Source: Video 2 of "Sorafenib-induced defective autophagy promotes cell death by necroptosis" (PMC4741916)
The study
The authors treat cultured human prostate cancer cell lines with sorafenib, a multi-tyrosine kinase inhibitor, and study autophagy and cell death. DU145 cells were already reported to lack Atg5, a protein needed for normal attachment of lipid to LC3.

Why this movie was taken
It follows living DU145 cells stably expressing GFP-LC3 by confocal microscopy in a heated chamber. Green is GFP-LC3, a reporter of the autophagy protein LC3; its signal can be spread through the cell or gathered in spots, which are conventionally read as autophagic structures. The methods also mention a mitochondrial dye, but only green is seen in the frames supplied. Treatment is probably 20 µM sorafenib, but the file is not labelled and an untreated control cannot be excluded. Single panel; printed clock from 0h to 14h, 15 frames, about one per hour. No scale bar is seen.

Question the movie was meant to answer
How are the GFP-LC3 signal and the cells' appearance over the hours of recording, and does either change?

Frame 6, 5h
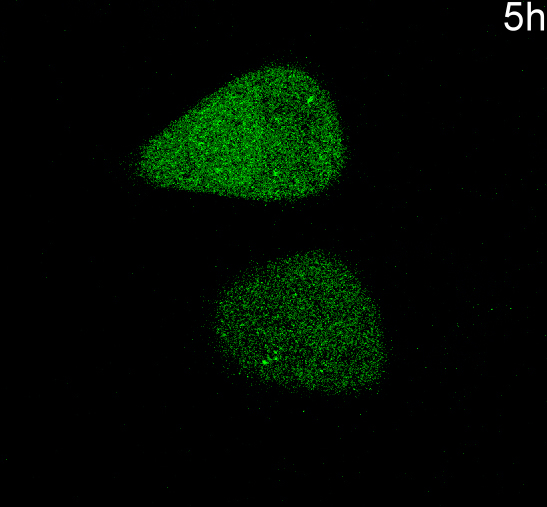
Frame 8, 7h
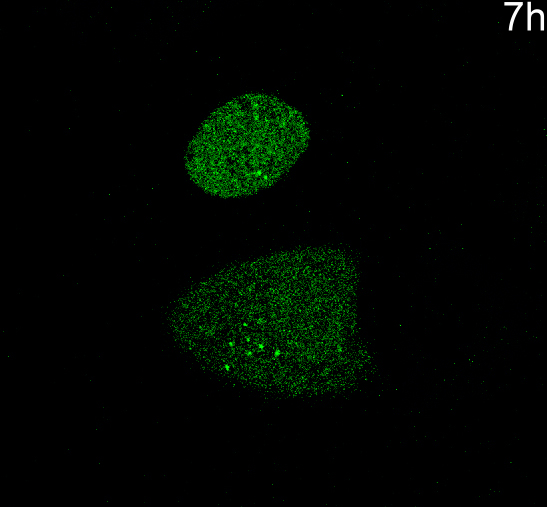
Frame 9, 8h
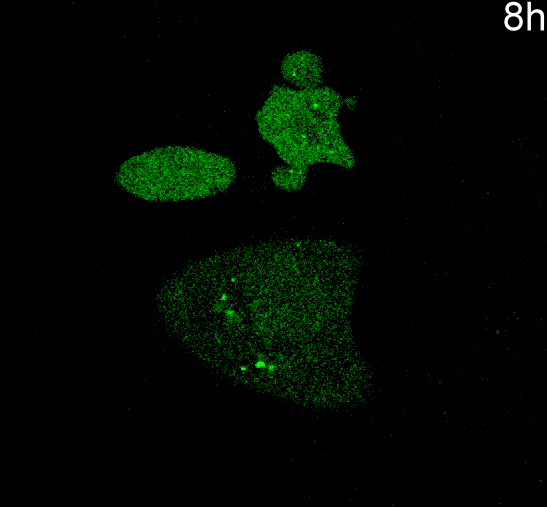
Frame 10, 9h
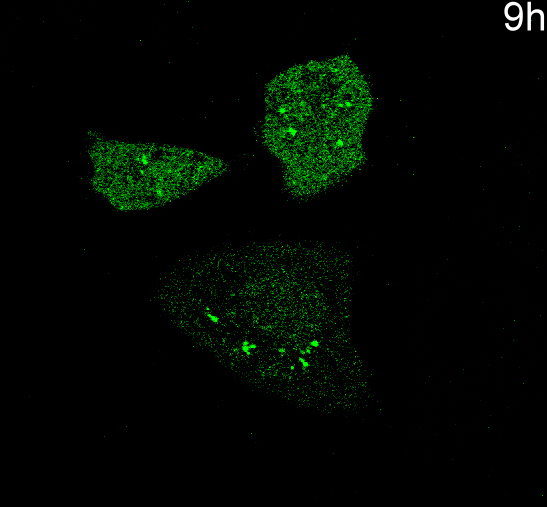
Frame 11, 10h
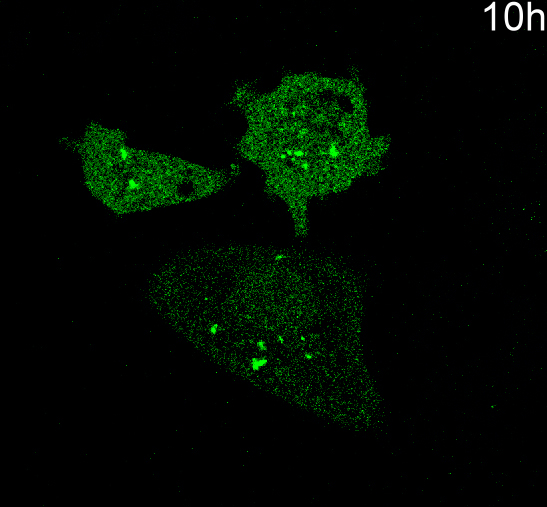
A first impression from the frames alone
LC3 spots build up first in the cell with less dispersed reporter; the brighter cell gains them only after division. Frames: the dimmer cell goes from a few specks at 6h to a clear group at 7-8h and enlarged clumps at 9h. The brighter cell keeps only small specks through rounding, and distinct spots appear in both daughters at 9h. Established knowledge: clumping caused only by over-expression should favour the cell with more GFP-LC3, and autophagosome formation has been reported to be suppressed in mitosis. Inference: reporter concentration alone does not set the onset. A shared stress may act on all the cells, with mitosis delaying the response in the dividing one. If mitosis also holds back spots in Atg5-deficient cells, the order of events would say something about the mechanism. Cell volume and focal height remain confounders.

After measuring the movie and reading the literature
Dim cell's brief lead in LC3 spots
In the one drug-treated pair that could be compared, the dimmer non-dividing cell showed large bright LC3 spots about one hourly frame before its brighter neighbour, which was apparently dividing; the two were about level by 9-10 hours, and a single optical slice of a rounded cell may explain the gap.

The test that would settle this, z-stacks of many dividing and undivided cells with a chromatin marker, does not exist in the material. What follows is one pair of cells.

The movie is the sorafenib-treated field of Fig 2A; the other movie is its control. In the control no cell divides and no bright clumps build up.

The first reader saw LC3 spots build up first in the dimmer cell, with the brighter one gaining them only after division. Part of this holds. Both cells carry specks from the start, and at 6h they are similar: 10 objects and 12. At 7h the bright cell has rounded but still has nine objects, and per area it is no poorer than the dim cell unless only the brightest spots count. At 8h, just after it split, the gap is clear: summed excess 18.6k against 6.3k, and 13.0k against 0.8k for bright spots. They are level by 9h at the standard threshold, by 10h at the stricter one. So the lead is in size and brightness, clear in one frame.

Hiding by the brighter background does not explain it: dim-cell spots from 7h and 8h pasted into the rounded cell or daughters were all found at the standard threshold. But several measurements count against a biological delay. At 7h the section-wide signal of the bright cell drops by 61%, so the slice missed most of it. Relative to the signal sampled, its spot load rose then. A swing of similar size per area occurs at 2h with nothing dividing, on few objects. The left daughter later loses and regains bright spots several-fold with no division. Contrast also shifts at 9h.

Cell-to-cell variation is another plain explanation. After 24h only about 44% of DU145 cells show foci (Fig 2C, Supp 8C), and endogenous LC3 and p62 spots differ greatly between neighbours (Supp 2).

A mitotic hold would fit published work: autophagosome initiation is repressed by CDK1 and restored after division (PMC7138195), and LC3 puncta fall in mitosis (PMC5129964). The former warns against using LC3 puncta for this question. LC3 structures can also form without lipidation in autophagy-deficient cells (PMC6625982), so these spots need not be autophagosomes.

The source reports foci by 8h and, in the passages found, neither division nor order. By eye its '8h' panel is the movie's 9h frame, so the gap is not shown. I judge this a weak, single-pair instance of a known kind, most likely slice sampling; a true mitotic hold stays possible, and its mechanism is untested.

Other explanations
1. True brief mitotic hold on foci, about 20%. For: 8h timing and catch-up at 9h; fewer LC3 puncta in mitosis is established (PMC5129964, PMC7138195). Against: at 7h, when the cell is round, spot load per area or per sampled GFP is not reduced; n=1.
2. Ordinary cell-to-cell variation, about 25%. For: only about 44% of DU145 cells have foci after 24h sorafenib and about 15% without (Fig 2C, Supp 8C, read from bars), and Supp 2 shows very uneven endogenous LC3/p62 spots between neighbours, also in control; the dim cell fades from mean 40 to 13. Against: the gap closes right after division.
3. Contrast or gain change, about 5% as sole cause. For: shift at 9h. Against: the 8h gap is within one frame.
4. Reporter level sets onset. Not refuted: bright cell has more specks in most early frames at T=45, fewer large spots at 8h; two cells cannot decide.

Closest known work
Nearest: PMC7138195 (opened): autophagosome synthesis is repressed at mitotic onset and restored after division through CDK1; it warns that LC3 puncta persist about 30 min and should not be used for this. Same expected pattern; uses ATG13/WIPI2 and does not mention ATG5-deficient cells.
PMC5129964 (passages): LC3 puncta reduced in early mitosis, flux active; four cell lines including HeLa, no sorafenib test in the passages read.
PMC6625982 (passages): LC3 structures, including non-lipidatable G120A, form in autophagy-deficient cells; no mitosis passage found.
PMC4741916 (source, passages): same cells and foci, no order or mitosis.
PMC7282624 (abstract only): CDK1 phosphorylates ULK1-ATG13 in mitosis.
Left as new: only a single unreplicated one-frame lag in ATG5-deficient, sorafenib-treated cells.

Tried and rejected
Noise-scaled threshold (6 MAD): rejected, favours the dimmer, quieter cell. Masking by bright background: rejected for 7-8h spots, partly valid for small 6h spots. Script of a check returned nothing and was replaced. Gain change as sole cause: rejected for 8h, within one frame. s002 as replicate: rejected, it is the control without division; its masks often merged touching cells, so no per-cell values are claimed. Edge sharpness as a focus measure: bright cell 5 px at 6h, 3 px at 7h, 4-5 px at 8h, dim 7-9 px; consistent with a steeper-sided rounded cell but not decisive.

